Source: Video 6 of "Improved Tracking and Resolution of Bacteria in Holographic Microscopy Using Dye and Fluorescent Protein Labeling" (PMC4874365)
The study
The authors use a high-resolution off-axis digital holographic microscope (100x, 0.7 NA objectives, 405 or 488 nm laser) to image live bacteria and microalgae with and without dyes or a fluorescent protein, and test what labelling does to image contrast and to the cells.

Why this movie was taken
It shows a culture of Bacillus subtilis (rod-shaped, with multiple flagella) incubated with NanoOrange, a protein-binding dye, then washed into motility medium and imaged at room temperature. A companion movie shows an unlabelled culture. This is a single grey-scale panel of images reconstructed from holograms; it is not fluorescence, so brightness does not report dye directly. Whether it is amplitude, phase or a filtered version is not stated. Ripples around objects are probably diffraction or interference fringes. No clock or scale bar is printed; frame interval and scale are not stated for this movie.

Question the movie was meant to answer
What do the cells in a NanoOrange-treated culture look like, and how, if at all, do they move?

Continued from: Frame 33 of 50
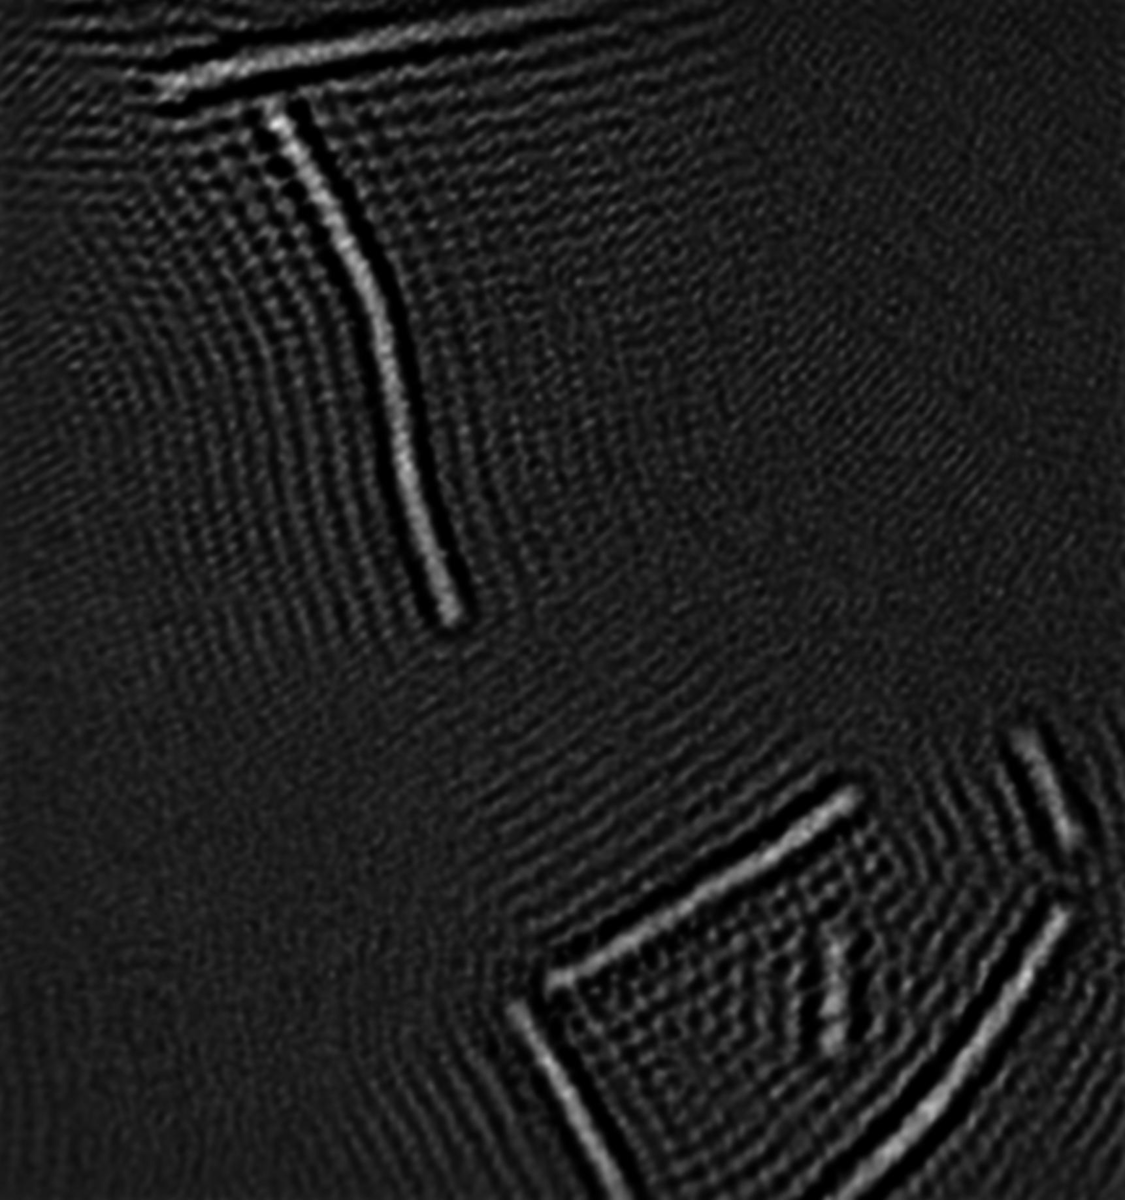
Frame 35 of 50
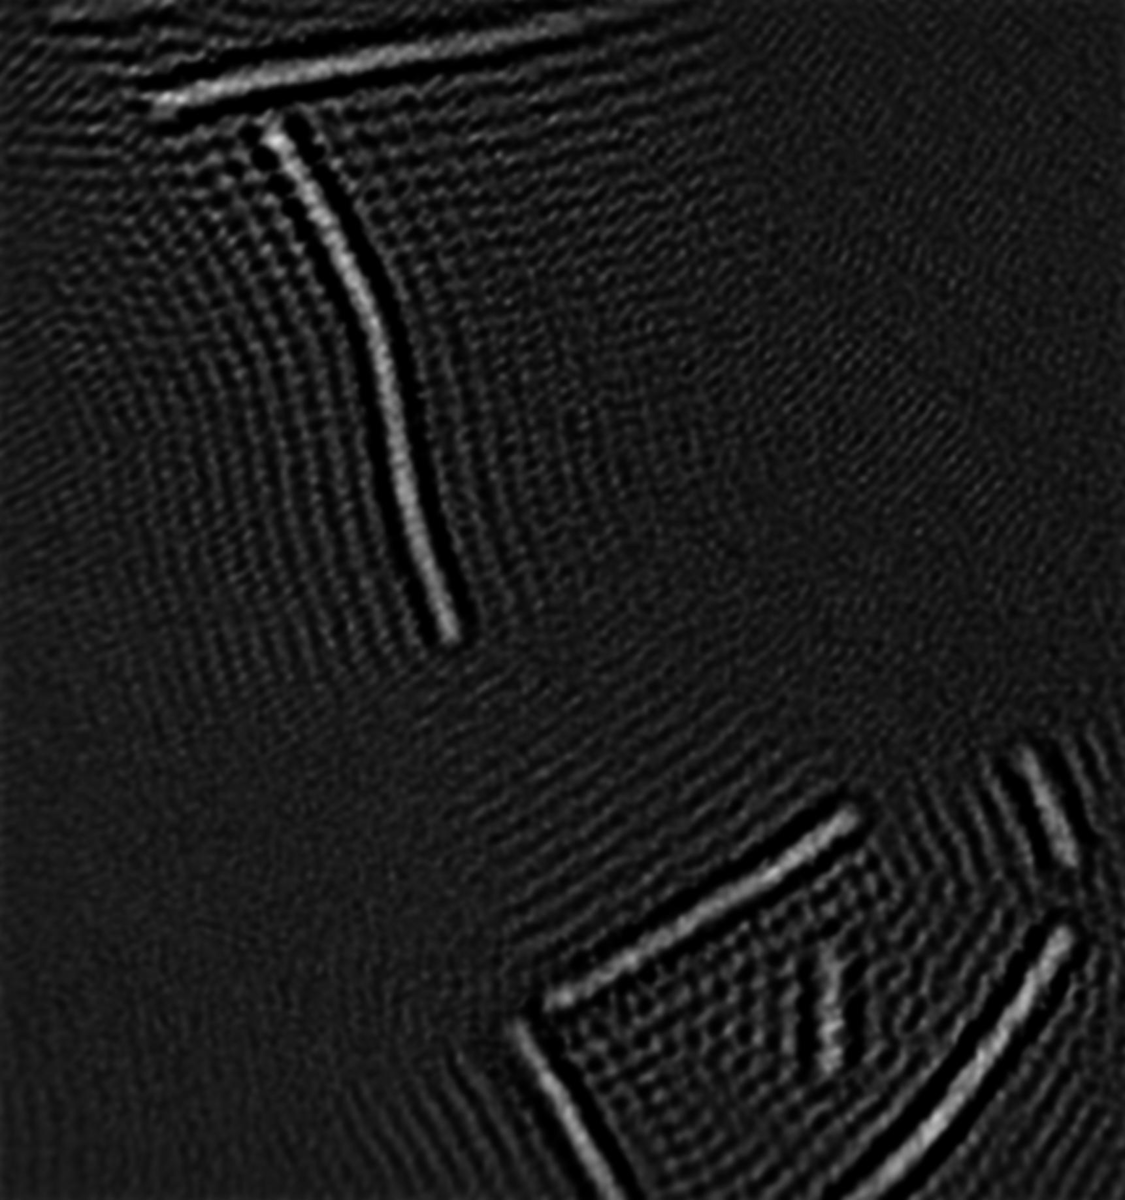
The cells are still carried passively by slow flow, and none swims. Over two similar steps, filaments and both short rods move together by a little under one cell width, whatever way they point. The short rod outside the group nearly keeps pace with the facing filament and holds its heading, so its earlier small lead and lag have not built into a run.

The isolated filament and the newcomer advance together and nearly keep their gap, so the slight narrowing between them has stopped. A small shift that does not build up says little about attachment; their end-to-side layout remains the better argument for separate neighbours. The newcomer is further exposed, but its far end is still unclear. A brighter streak beyond its visible tip could be another cell arriving or only a strong fringe.

The upper angled filament holds its angle to within measurement error. The corner gap barely changes, and no growth or division is visible.

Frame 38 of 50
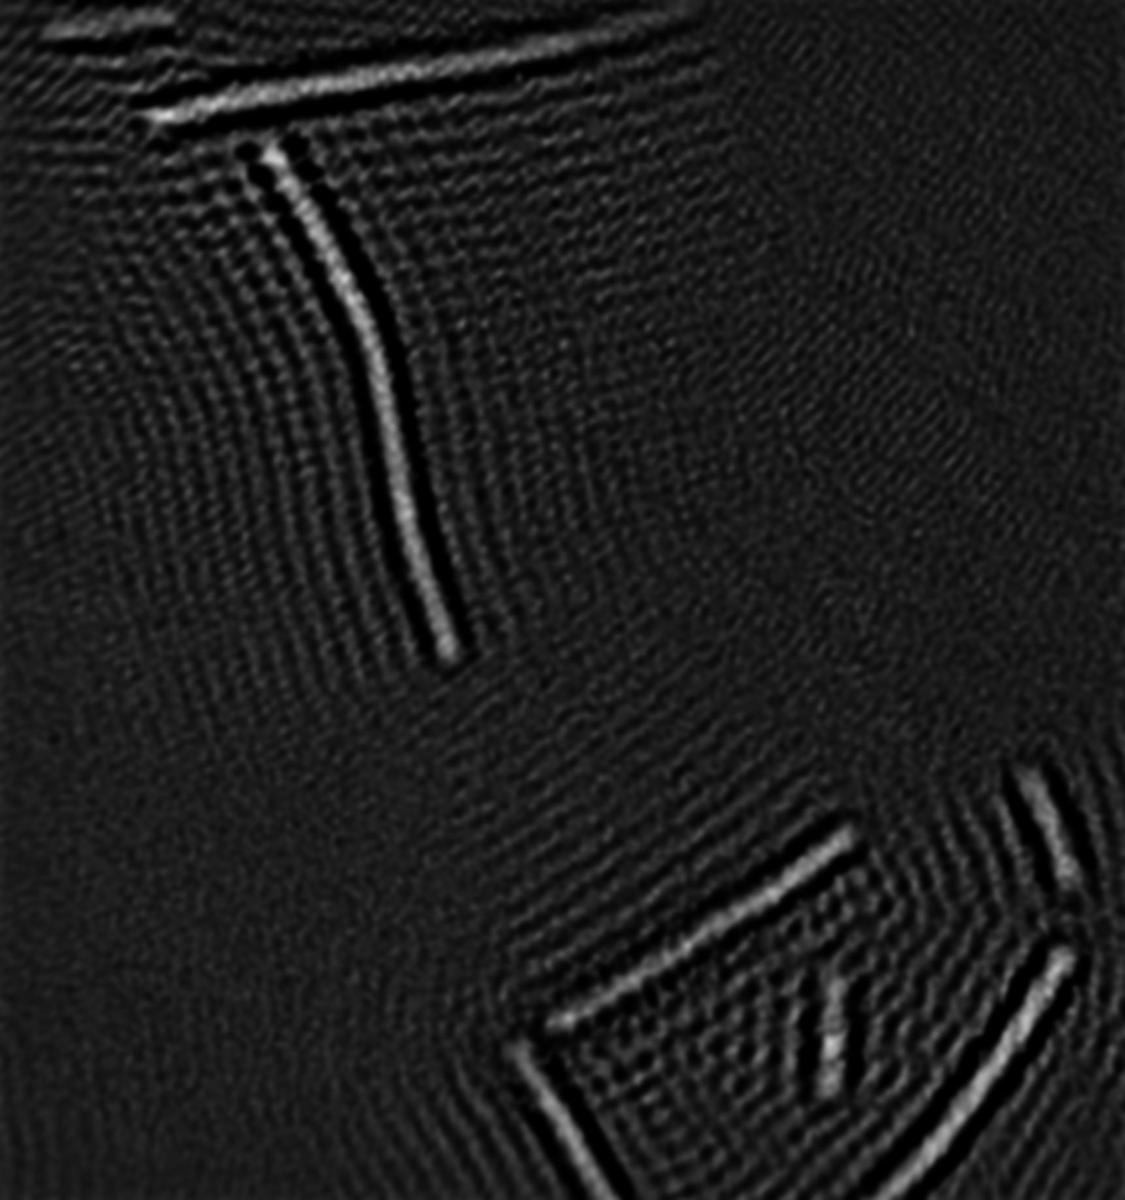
The cells are still carried passively by slow flow, and none swims. After another shared standstill, probably a repeated frame, the grouped filaments, both short rods and the isolated filament move together by a little under one cell width, whatever way they point.

The newcomer moves a little less, so its space from the isolated filament widens by a fraction of a cell width. Such lags have come and gone before, which suits uneven flow better than thrust. Most of its length is now exposed and its far end seems to lie close to the field edge, making it one of the longest filaments or chains here. The streak beyond its tip is now a distinct, short bright body moving with it, so another cell is likelier than a fringe, though its full length is hidden.

The upper angled filament turns by a little under a degree, its corner end moving farther, in the same sense as its net turn so far. It now lies nearly five degrees from its starting angle, a slow rotation that uneven flow could produce. The short rod outside the group turns back by about two degrees. The corner gap barely changes, and no growth or division is visible.

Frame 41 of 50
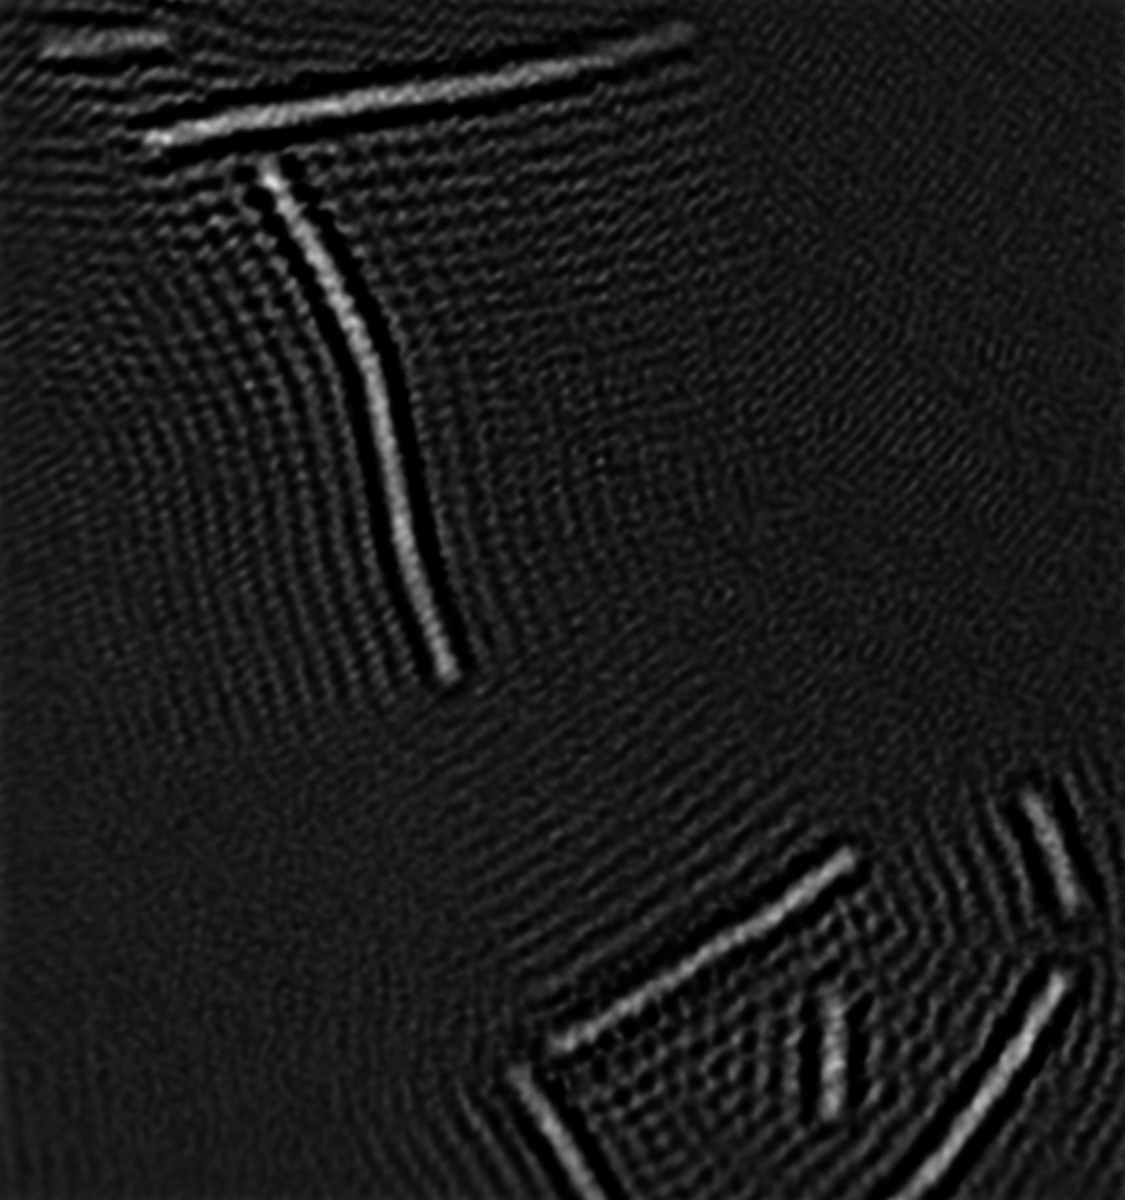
The cells remain passive, carried by slow flow, and none swims. After another shared standstill, probably a repeated frame, filaments and short rods again move together by a little under one cell width, whatever way they point.

The newcomer now shows both ends, so it is a filament or chain about as long as the isolated one. Its far end fades, perhaps because it tilts out of focus. It keeps pace with the isolated filament or slightly closes the space between them, so the widening noted before has not continued. The body beyond its tip now looks like a whole short rod, similar in length to the other two. It too drifts with its neighbours, mostly broadside, so a third short cell shows no sign of thrust.

The weak short rod loses its patchy banding, again arguing against a septum. The angled pair's corner gap barely changes, and no growth or division is visible.

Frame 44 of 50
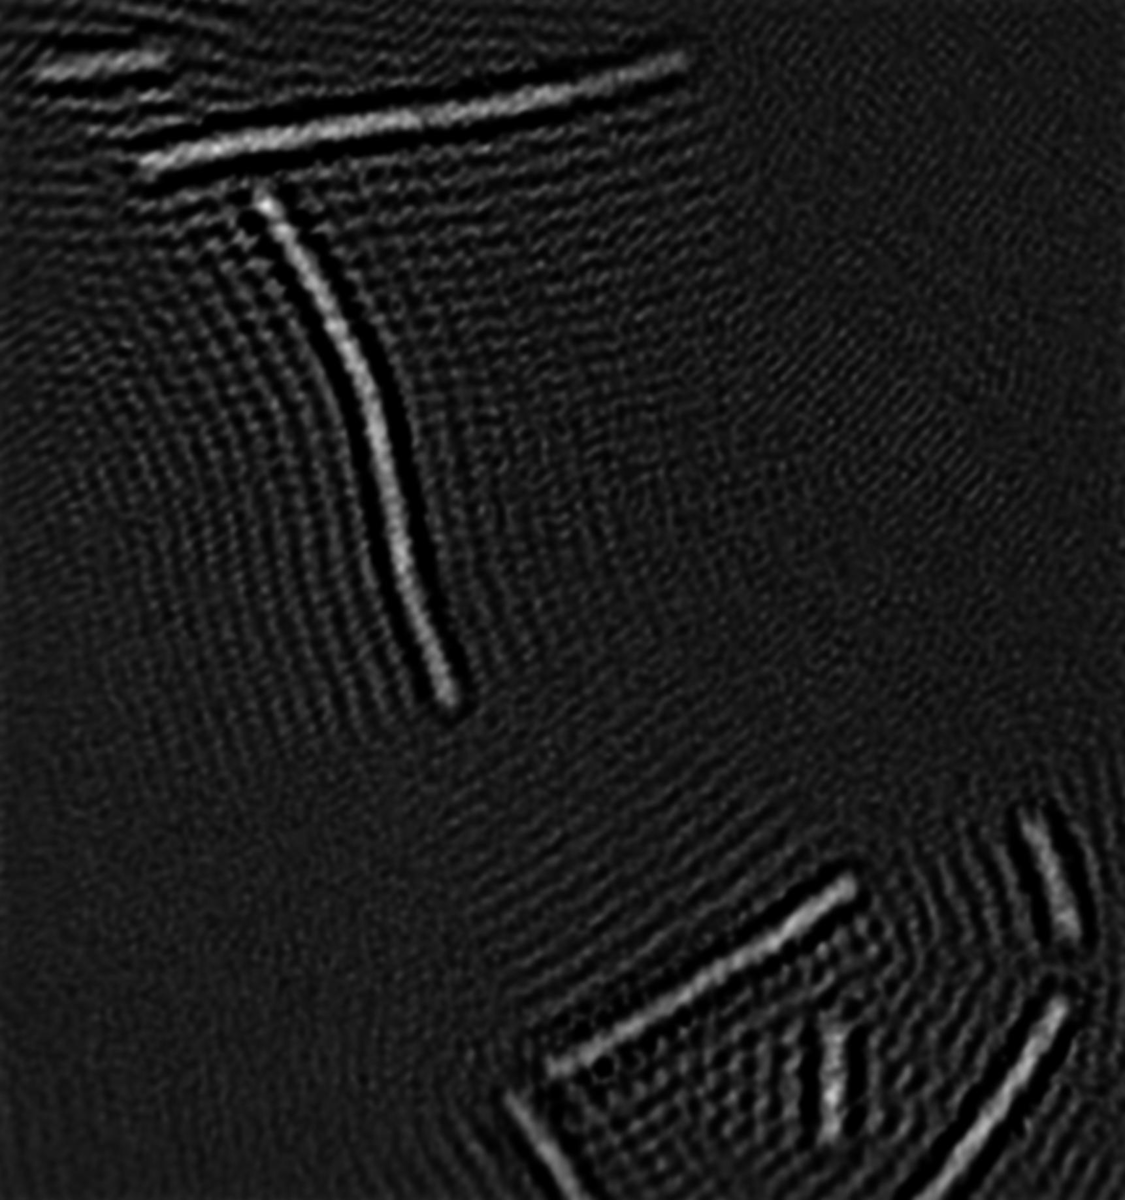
The cells remain passive, carried by slow flow, and none swims. After another shared standstill, probably a repeated frame, the filaments and all three short rods again move together by about one cell width over two steps. The short rod beyond the newcomer advances nearly broadside at close to its neighbour's rate, so a second look at this third short cell again shows no thrust.

The newcomer keeps its space from the isolated filament, and its contrast now dips rather sharply about halfway along, where a fainter dip was present one step earlier. A septum or junction between chained cells might do this, but fringes from its neighbours could too. The weak short rod is patchy again, another change that comes and goes.

The upper angled filament turns back by about a degree, cancelling only a small part of its earlier net turn, and its corner gap is unchanged. Its partner is now largely out of the field, so the hinge question will probably stay open. No growth or division is visible.

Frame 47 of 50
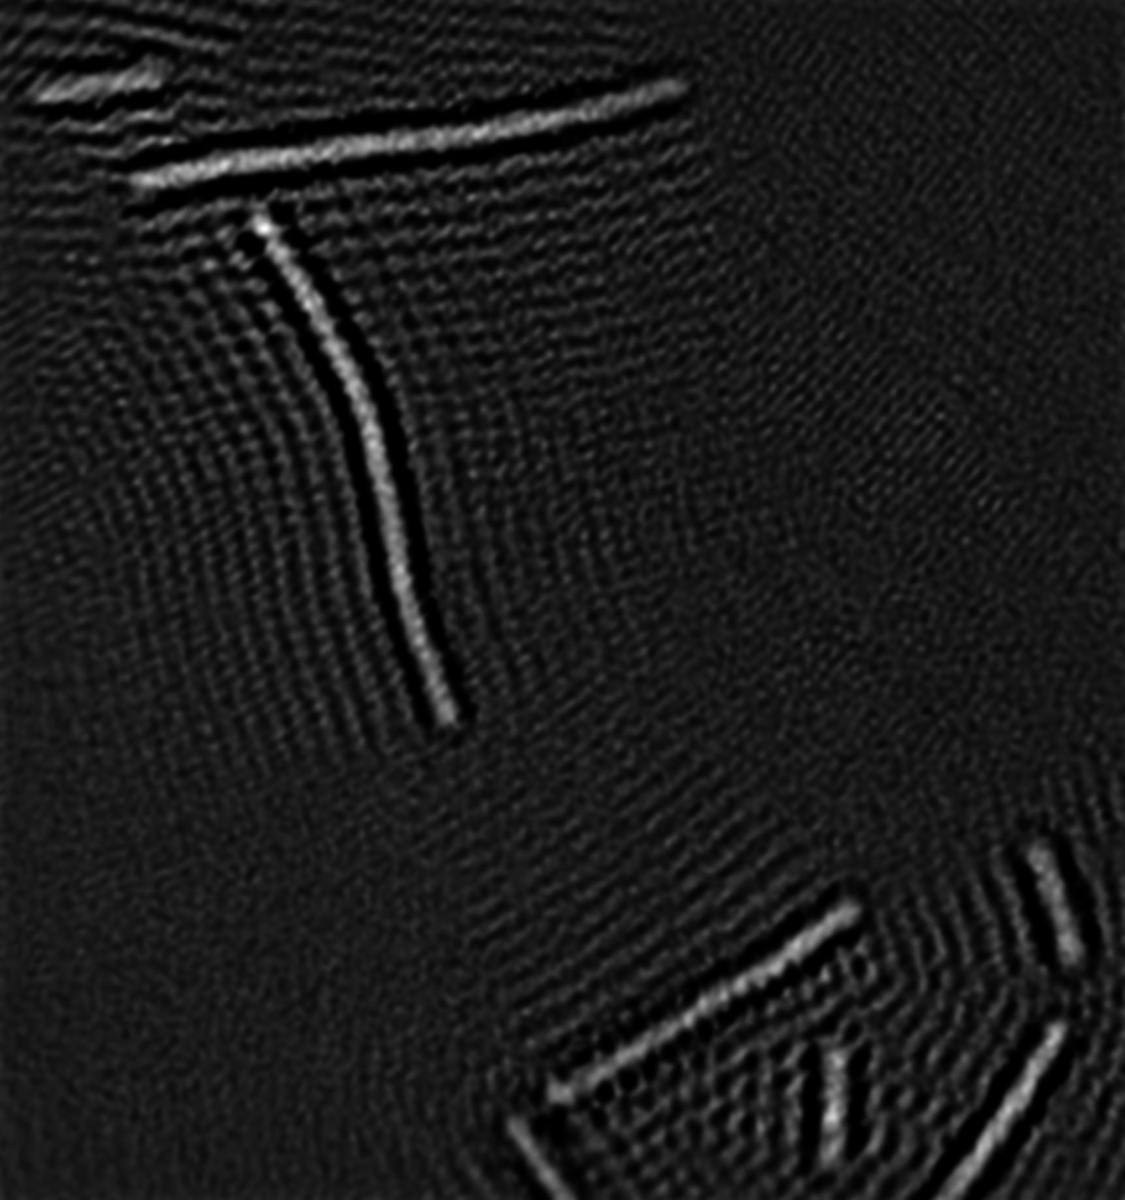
The cells remain passive, carried by slow flow, and none swims. After another shared standstill, probably a repeated frame, the filaments and all three short rods again move together by about one cell width over two steps. The isolated filament slips slightly behind the group, another small difference of the kind that has come and gone before.

The newcomer turns by about a degree, its far end moving a little farther than the end near the isolated filament, as uneven flow or Brownian rotation would allow. Its dip in contrast is shallower but has not gone, and it stays about halfway along the body as the cell moves. A septum or junction should keep a fixed place in the wall, so the dip could mark one. The neighbours' fringes travel with the cells too, however, so they remain an alternative.

The gaps at the newcomer's side and at the angled pair's corner are nearly unchanged, and no growth or division is visible.

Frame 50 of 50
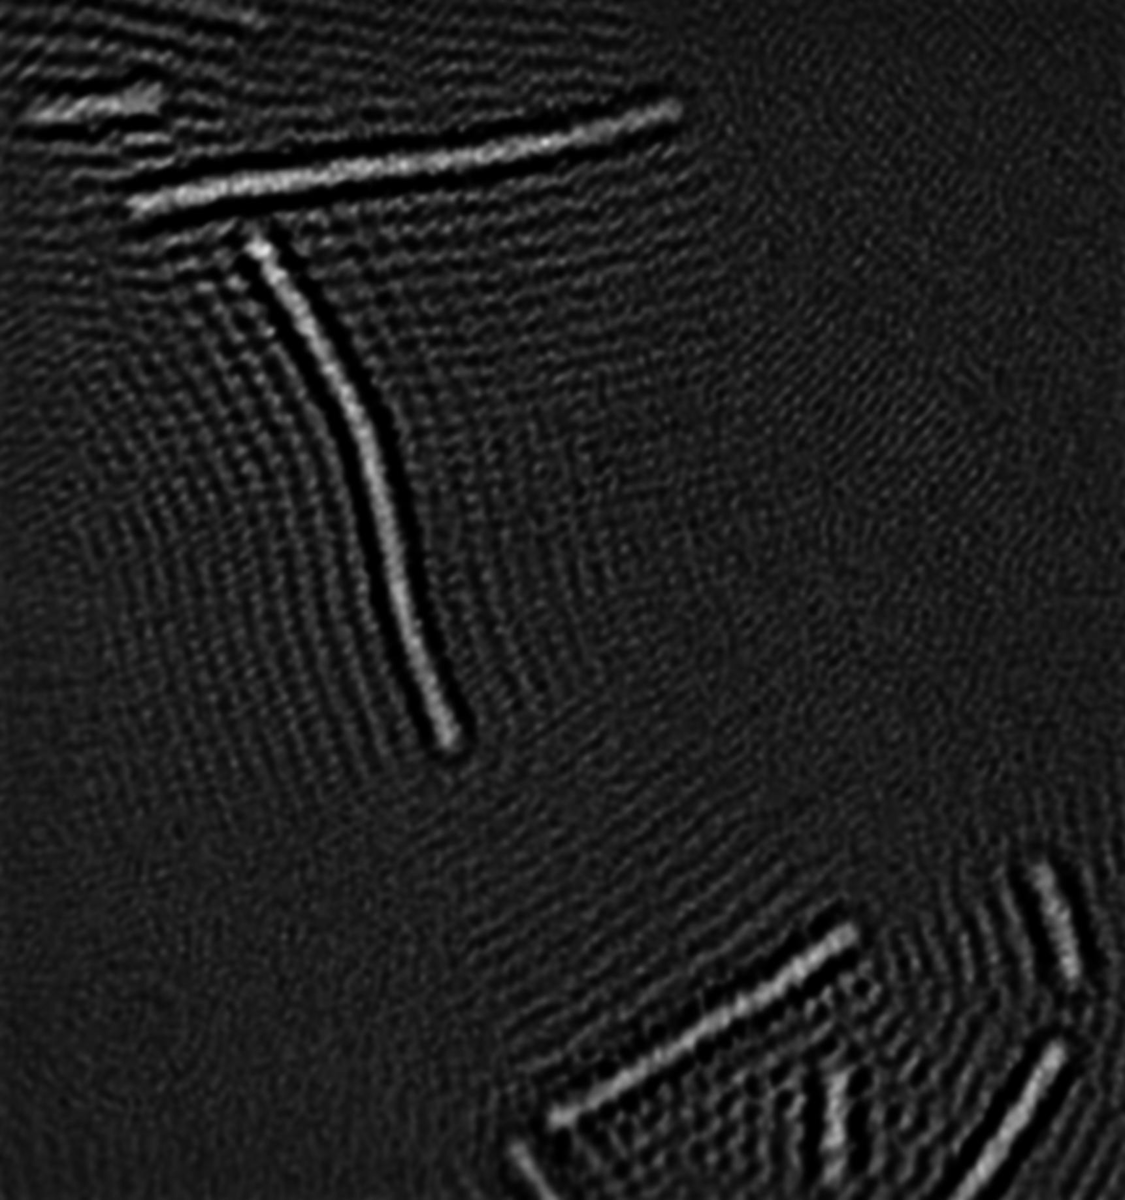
The cells end the movie as they began, carried passively by what is probably slow flow. After another shared standstill, probably a repeated frame, the filaments and all three short rods move together by a little under one cell width, whatever way they point. The newcomer still travels broadside while the isolated filament moves mostly lengthwise, and their gap hardly changes. The newcomer keeps its mid-length dip in contrast, which could be a junction between chained cells or a fringe. A short streak beyond the third short rod may be another cell drifting in, but fringes could also produce it. The upper angled filament hardly turns now, ending four to five degrees from its starting angle, and its corner gap holds, leaving attachment unresolved.

Across the movie, this treated culture shows long filaments or chains and a few short rods, none of which visibly swims, grows or divides. The chains may have been sessile already, or NanoOrange or washing may have impaired their flagella. Separating these needs the unlabelled companion, and without a clock, the lack of growth may only mean a short recording.

